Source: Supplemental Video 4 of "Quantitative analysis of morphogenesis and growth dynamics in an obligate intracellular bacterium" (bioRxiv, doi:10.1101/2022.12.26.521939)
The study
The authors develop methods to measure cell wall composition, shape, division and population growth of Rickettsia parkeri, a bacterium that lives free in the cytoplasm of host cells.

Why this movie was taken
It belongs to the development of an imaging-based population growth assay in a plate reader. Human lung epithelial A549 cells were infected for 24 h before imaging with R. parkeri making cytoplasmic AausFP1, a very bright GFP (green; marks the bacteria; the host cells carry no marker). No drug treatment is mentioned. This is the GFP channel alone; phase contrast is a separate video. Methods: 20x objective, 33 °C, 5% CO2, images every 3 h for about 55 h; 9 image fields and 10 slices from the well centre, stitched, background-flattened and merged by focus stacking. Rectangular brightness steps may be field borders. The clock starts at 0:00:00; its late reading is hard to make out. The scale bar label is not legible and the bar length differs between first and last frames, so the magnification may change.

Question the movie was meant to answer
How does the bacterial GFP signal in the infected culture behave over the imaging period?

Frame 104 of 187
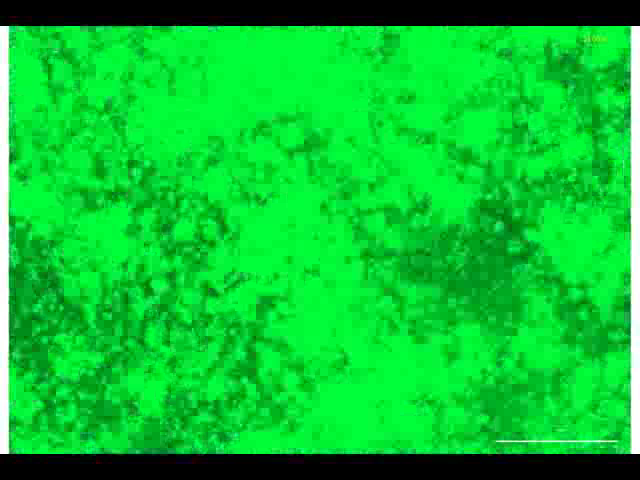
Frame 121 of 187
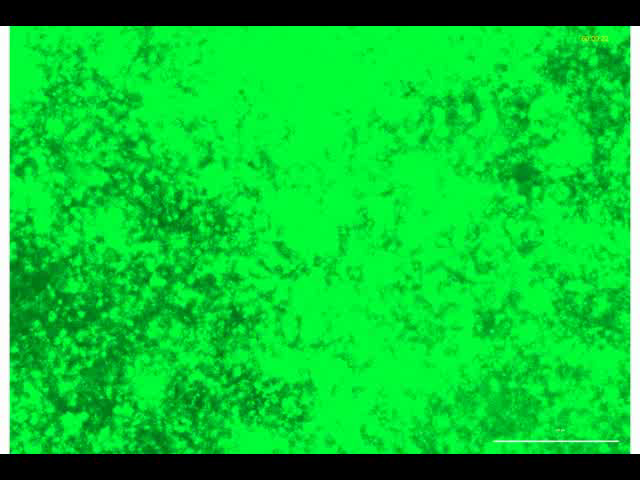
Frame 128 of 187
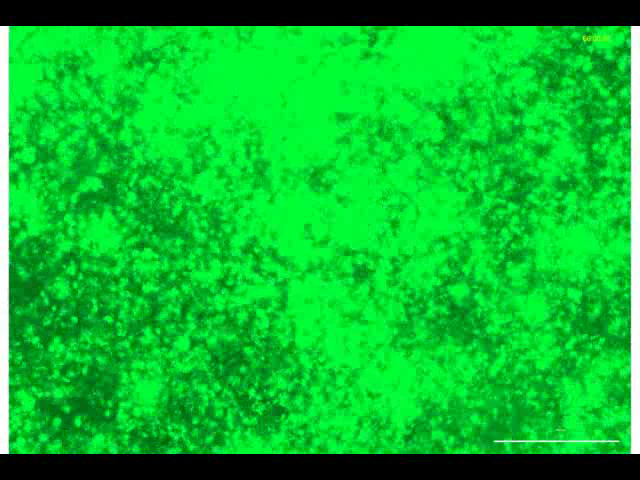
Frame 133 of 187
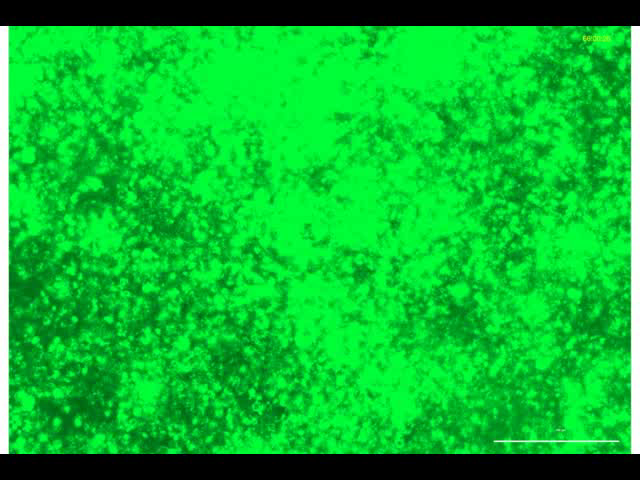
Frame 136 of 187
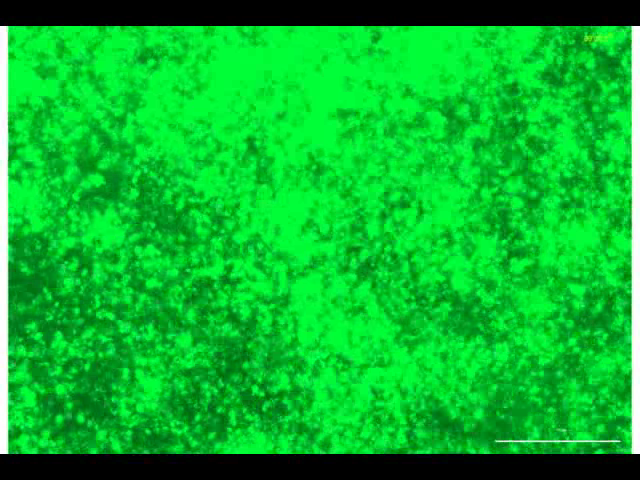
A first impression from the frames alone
Bacterial signal outlasts host rounding by many hours. Seen: the AausFP1 sheet stays solid in parts of the lower central column until about 66-69 h, while my notes on the companion phase view record packed round hosts there by 51-54 h and nearly complete rounding by 60 h. The grains then dim while the round cells hold their places. Established: Rickettsia needs host cytosol to grow and GFP is stable. Inference: the order is host rounding, then a lag, then loss of bacterial signal. The bacteria or their GFP may be retained in rounded hosts, or some hosts may stay permeability-intact for hours after rounding. Display saturation could hide earlier loss, so the length of the lag is an upper bound.

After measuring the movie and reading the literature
Bacterial glow lingers after host cells round up
In two movies, most of the fluorescence from Rickettsia remained for 30 hours or more after the infected cells rounded up, but it stopped rising soon after rounding, the long solid green sheet was mostly clipped display, and nothing shows that the bacteria or hosts were still alive.

What is missing comes first: nothing in these movies reports whether bacteria or hosts are alive after rounding. No dye, late plaque count, bleaching control or uninfected culture is available. The cause of the lingering glow is therefore inferred.

When R. parkeri fills a culture, the host cells round up and pile into bright clumps. The first reader saw green signal stay solid for many hours afterwards. The order of events is right, but the long solid phase mostly belongs to the display. I registered the phase movie to the lower-centre tile of the green movie. Host texture levels off at 51-54 h and nearly all hosts are round by 57-60 h. Green signal peaks at 57 h, with 55% of pixels clipped, and is falling by 60 h. Only 14 of 66 blocks are still solid at 66 h and 7 at 69 h.

A lag does remain. GFP peaks after local rounding in 57 of 66 blocks, and in 8 of the 10 with little clipping; median lags to peak are 6 h and 4.5 h. Yet blocks that round early and late peak at the same time, and local rounding hardly predicts the peak. This speaks against a delay set host by host. The claim that grains dim also fails.

The GFPuv movie, almost unclipped, repeats the field-level pattern: a peak at 54 h, a small fall, then a level tail to 93 h, with at least half of the rise kept in 121 of 126 blocks; 11 blocks peak at 75 h or later. Its phase field could not be registered. The BFP pair ends too early. Rounded cells stop changing place at 57-63 h in both phase movies, apart from isolated drops in correlation that I take for field shifts. I infer that most late glow is stable protein in inert bacteria and host remains. Brief further growth is possible but not shown.

Much of this is in the source paper. Supplemental Fig 3A shows the brightest GFP in rounded hosts, 3B plots a later GFPAa fall, and the Methods collect metabolically active bacteria at about 80% rounding. GFP persistence in dying cells is in PMC6100089. What is left is a rough lag and the 60-93 h tail in two movies. One caution: three of three Vero panels in Supplemental Fig 3A look like the same field as Video 3, captioned A549, so the host is uncertain. The finding is ordinary and scored low.

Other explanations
(a) Live bacteria grow on for some hours in rounded, intact hosts: about 40% as a contributor to the rise after rounding, and compatible with residue later. For: 57 of 66 blocks peak after rounding; Methods harvest metabolically active bacteria from Vero at ~80% rounding. Against: early- and late-rounding blocks peak at the same time, which points to field-wide spread, blur or neighbouring cells rather than a delay set by each host.
(b) Lag wholly a saturation artefact: about 10%. Against: 9 of 10 little-clipped blocks and unclipped Video 2. Accepted for most of the 66-69 h 'solid' reading.
(c) Focus, field shift or settling debris: contributes. Floating blur after 51 h; Video 2 maxima 1742, 967, 1679 at 54, 69, 81 h. Does not explain the same peak and tail in both movies.
(d) Rounding from crowding or medium exhaustion: not excluded, no uninfected control.
(e) Photobleaching as the cause of the small fall: untested; the level tail argues weakly against it.

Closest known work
Nearest: the source preprint itself (opened): live bacteria taken from mostly rounded Vero hosts, and Supp Fig 3 with bright GFP in rounded hosts followed by a fall for GFPAa. Left over: a rough lag measurement and the level of signal at 60-93 h.
Nearest other paper, PMC6100089 (opened): in GFP-expressing A549 cells GFP does not always track ATP; signal is lost mainly by leak after membrane perforation, and apoptotic cells differ little from live ones. Same principle; GFP is host-made, no bacteria.
PMC4981112 (opened): SFG Rickettsia in Vero by qPCR, highest load at 72 h, decline phase not studied; no imaging.
PMC3203148 (opened): timing of Rickettsia plaques and host death after chloramphenicol; different trigger, no bacterial fluorescence lag.
PMC5682879 (abstract only): death and lysis are separable in pyroptosis; not Rickettsia.

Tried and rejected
Local rounding time as predictor of GFP peak or 10% fall: weak, opposite signs; early and late blocks peak together. Registration of Video 1 to Video 2: no reliable match, although the method found Video 3/4. Local maxima as bacterial counts: non-monotonic, focus dependent. First version of that script failed. Scripted matching of Supp Fig 3 to Video 3: a check listed no files, so the match is by eye. BFP pair as replicate: ends too early. Not possible here: dye entry, PFU, bleaching or uninfected controls.

